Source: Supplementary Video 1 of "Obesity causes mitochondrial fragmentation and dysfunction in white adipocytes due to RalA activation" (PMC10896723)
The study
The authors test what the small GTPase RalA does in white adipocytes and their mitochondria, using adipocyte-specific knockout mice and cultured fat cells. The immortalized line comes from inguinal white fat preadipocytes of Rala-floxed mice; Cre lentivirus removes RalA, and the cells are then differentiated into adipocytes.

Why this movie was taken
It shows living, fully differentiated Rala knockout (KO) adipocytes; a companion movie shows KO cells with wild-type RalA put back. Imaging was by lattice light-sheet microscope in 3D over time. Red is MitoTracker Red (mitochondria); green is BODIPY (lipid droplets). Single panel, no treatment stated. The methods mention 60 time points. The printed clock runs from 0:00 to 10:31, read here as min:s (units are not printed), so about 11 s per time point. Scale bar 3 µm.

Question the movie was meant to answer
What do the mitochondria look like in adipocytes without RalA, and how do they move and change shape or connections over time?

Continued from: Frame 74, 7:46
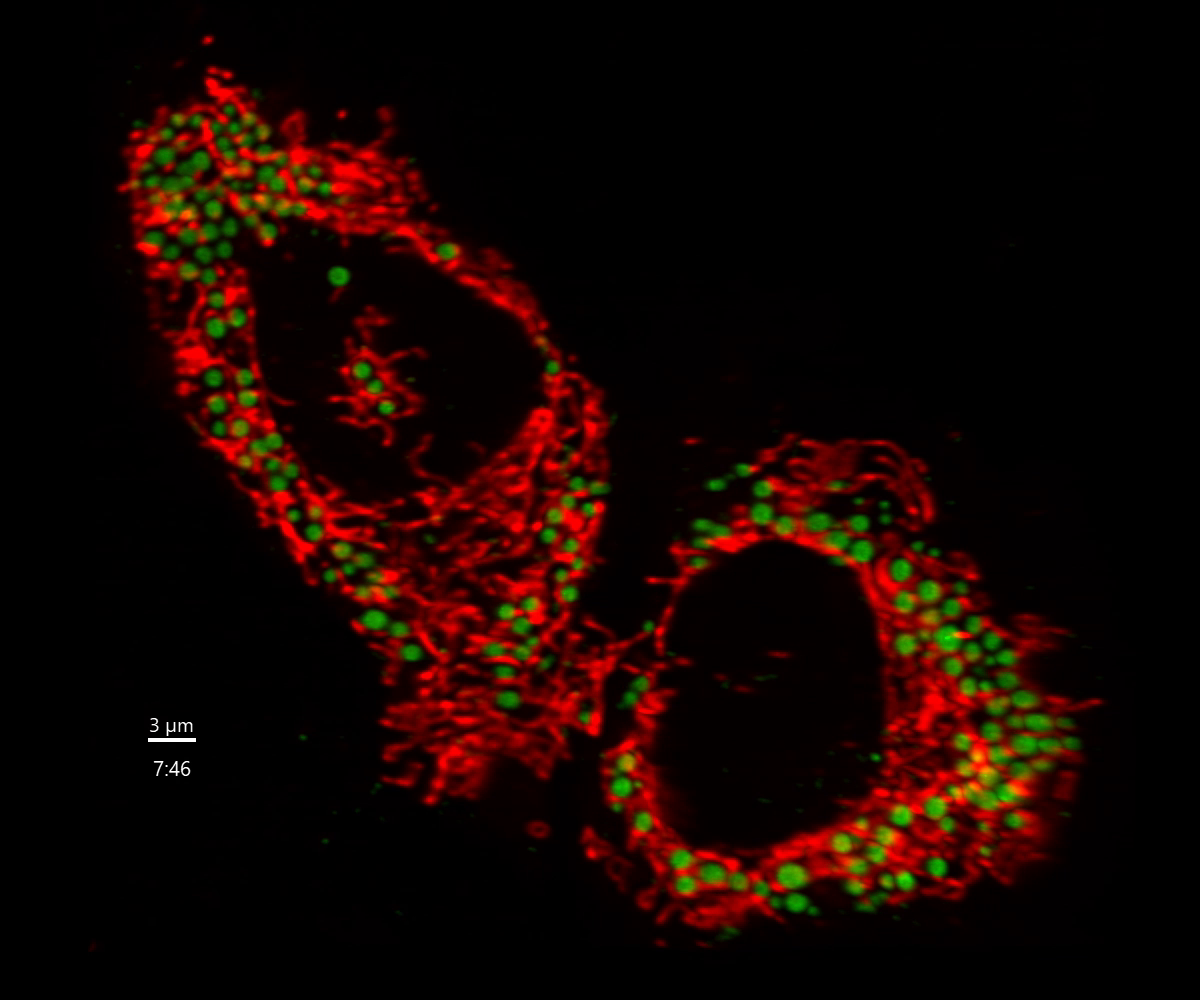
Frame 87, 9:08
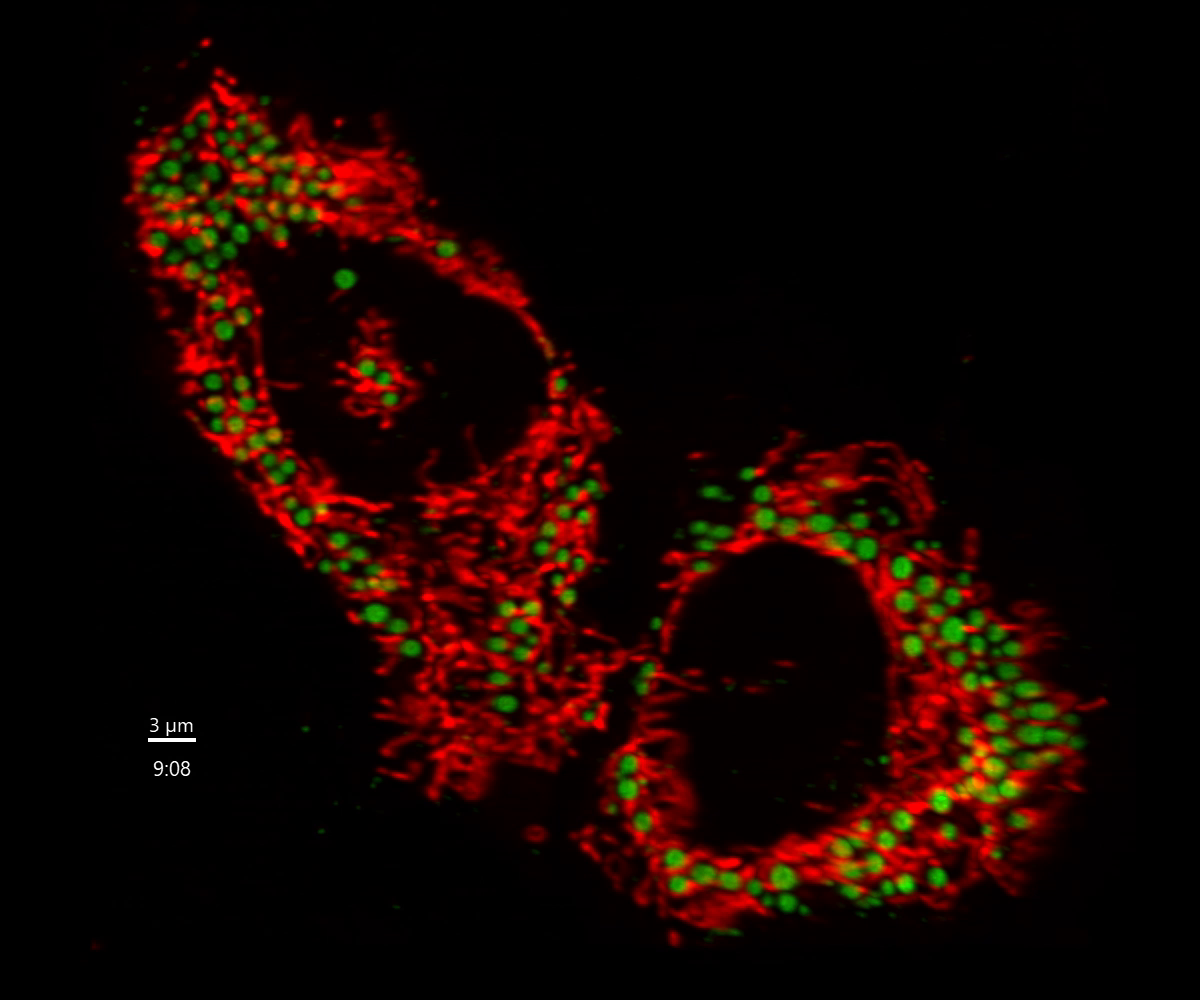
Mitochondria keep spreading from the lower cell's rim over its nucleus, the largest local change so far. The short spikes lengthen into a comb of separate tubules reaching almost 4 µm inward by 9:08, while the other sides of that nucleus barely change. A depth shift of the whole cell would alter every side, so tubules sliding over or under the nucleus, or local tilting of its edge, is more likely.

In the upper cell, thin strands linking the two flanks along the edge of the nucleus give way. A beaded strand spans from flank to flank at 8:04–8:17, breaks up at 8:24 and is open by 8:36, leaving a gap of over 1 µm that is still there at 9:08; a fainter strand beside it goes at the same time. Fission, rupture under tension or sliding out of depth could each do this. Over the nucleus, the star holds a few arms until about 8:43, then draws into a compact, looped cluster by about 8:55, while its three droplets move only about 0.6 µm, so its arms are probably flexible tubules that fold. Between nucleus and tapering end, strands look briefly more broken around 8:55–9:08; early fragmentation is possible but the change is small.

The rim's droplet burst has ended: the leader and the pair advance less than 1 µm.

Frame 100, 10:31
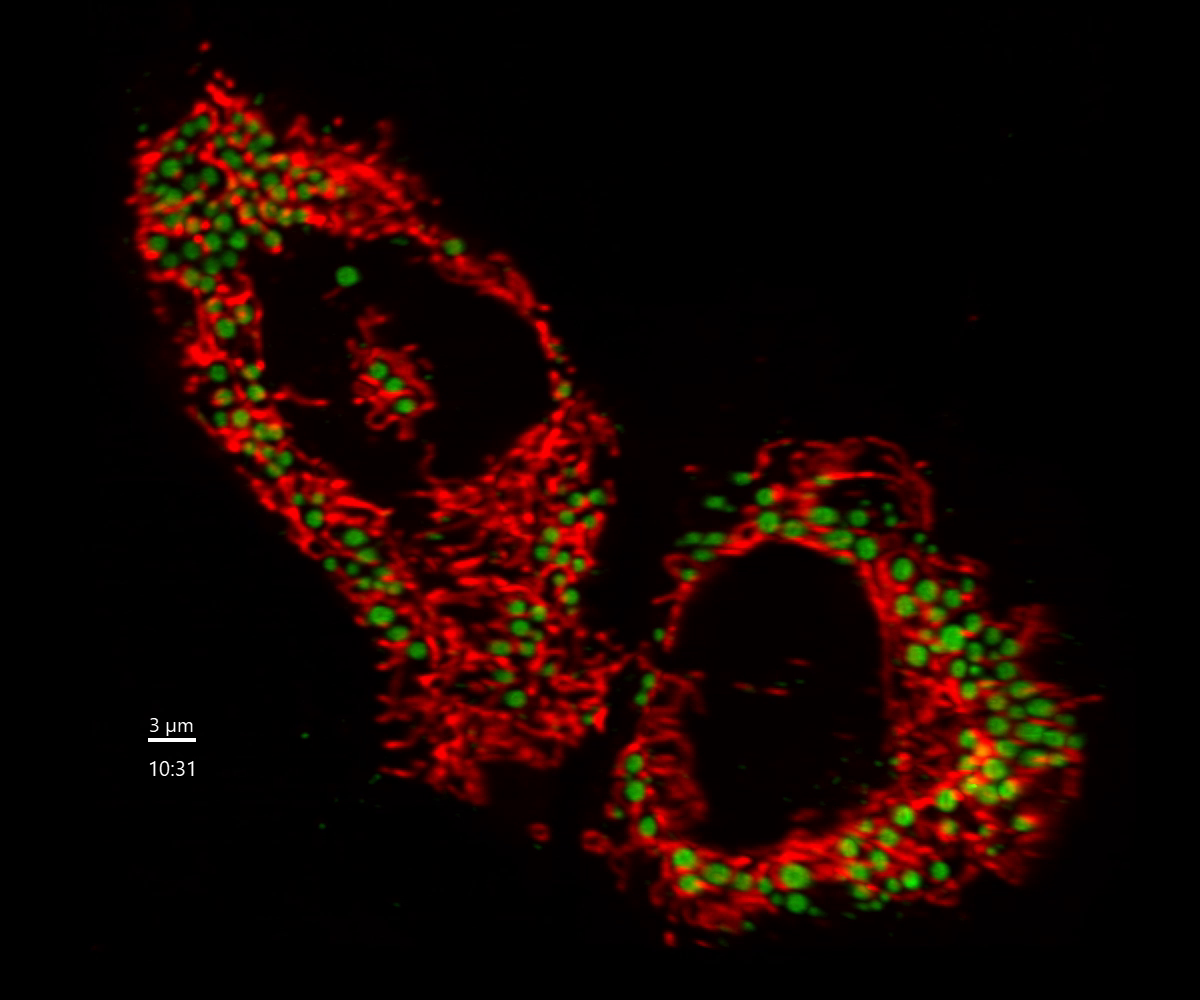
A tubule over the upper nucleus comes free of the outer flank and then touches it again, the clearest separation and re-contact in this movie. It projects from the flank at 9:08; by 9:21–9:34 it lies free with a swollen, rounded end and a gap of about 0.5 µm, visible length about 3.5 µm. By 9:59 its end meets the flank again and stays there to 10:31. Fission followed by fusion would look like this, but so would detachment of an overlapping tubule and renewed contact.

The gap along the edge of the upper nucleus does not close by 10:31, so those strands have stayed apart for about two minutes. The briefly broken look between nucleus and tapering end has gone by 9:21, which argues against lasting fragmentation there; strands still lie mostly crosswise, as before. The cluster over the nucleus enlarges slightly by 9:47 but stays compact and looped, and its three droplets shift together by nearly 1 µm while the larger droplet nearby hardly moves, suggesting local transport or flow.

In the lower cell, the comb of tubules grows to over 4 µm across the nucleus, the outer arcs persist, and the rim droplets move under 1 µm.

Across the movie, mitochondria without RalA stay elongated and mobile. Impaired fission fits, but the rescued cells must test it.

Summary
These two fat cells lack RalA. Their mitochondria stay mostly as long, thin tubules around many small lipid droplets from 0:00 to 10:31. Fission, fusion and cytoskeletal transport normally set such a network; here bending, sliding and tilting explain most of the visible change. The cluster over the upper nucleus rearranges into a star by 2:20, compacts at about 8:55 and stays compact. The lower cell's outer loops lie side by side as arcs within a few minutes and persist. In its thin rim, a mitochondrial strand parts between 3:18 and 3:37, reconnects in view by about 5:38 and parts again by 7:46.

The largest change comes late. From about 7:00, mitochondria spread from that rim over the lower nucleus as a comb of tubules, reaching over 4 µm by 10:31, while the other sides of the nucleus barely change. In the upper cell, strands linking the flanks along the nucleus part by 8:36 and stay apart. Beading around 9:00 is brief, so lasting fragmentation is unlikely. Droplet sizes show no clear change.

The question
The movie answers the question partly. Without RalA, adipocyte mitochondria are elongated, crowded and mobile, as the frames at 0:00, 2:20, 5:12, 7:46 and 10:31 all show. They bend, slide, fold and reorient. Part of this motion is probably passive, since cytoplasm and droplets move too: in the lower cell nearly all droplets followed throughout circulate the same way around the nucleus, by about 1 µm.

Changes in connection stay unresolved. The rim strand's gaps (3:37, 7:46), the parting along the upper nucleus (8:36) and the flank tubule that comes free by 9:21–9:34 and touches again by 9:59 could be fission and fusion, or overlap and tilting out of the imaged depth. If any is fission, RalA loss has not abolished division. The companion movie's rescued cell also holds long tubules beside short, separate pieces; a rough measure of piece length barely separates the two fields (about 4.2 versus 3.8 µm, weighted by length), while the pattern changes faster in these KO cells. With one field each, crowded differently, and no Drp1 marker, the movies do not by themselves attribute the shape to RalA loss.

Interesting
1. Three droplets and the mitochondrial cluster over the upper nucleus travel together by about 2–3 µm while roughly keeping their spacing. They may be tethered, or carried in a shared cytoplasmic fold. Their association is clear; tethering is a guess. Depth-resolved tracking and perturbing contact proteins such as perilipin 1 or 5 (PMC7769837) could test it.

2. Droplets in the lower cell's rim move back and forth: a jump toward the outer arcs at 1:36–2:01, a stepwise retreat of 5–6 µm until 6:48, then a larger burst by 7:46. The strand parts once after a retreat and once during the burst, and the comb of tubules starts to spread as the burst begins. Moving cytoplasm may stretch or displace mitochondria. The reversals and timing are clear; the cause is not, with only two partings. Microtubule depolymerisation, a nuclear dye and a Drp1 marker would help separate motor pulling, flow and fission.

3. A MitoTracker-labelled ring, roughly 1.3 µm across, persists near the upper cell's tapering end, apparently outside both cell bodies. It could be a ring-shaped mitochondrion in an unseen process, a released mitochondrion or dye-retaining debris. Its persistence is clear and its identity is not. A membrane dye and a matrix-targeted fluorescent protein would help.

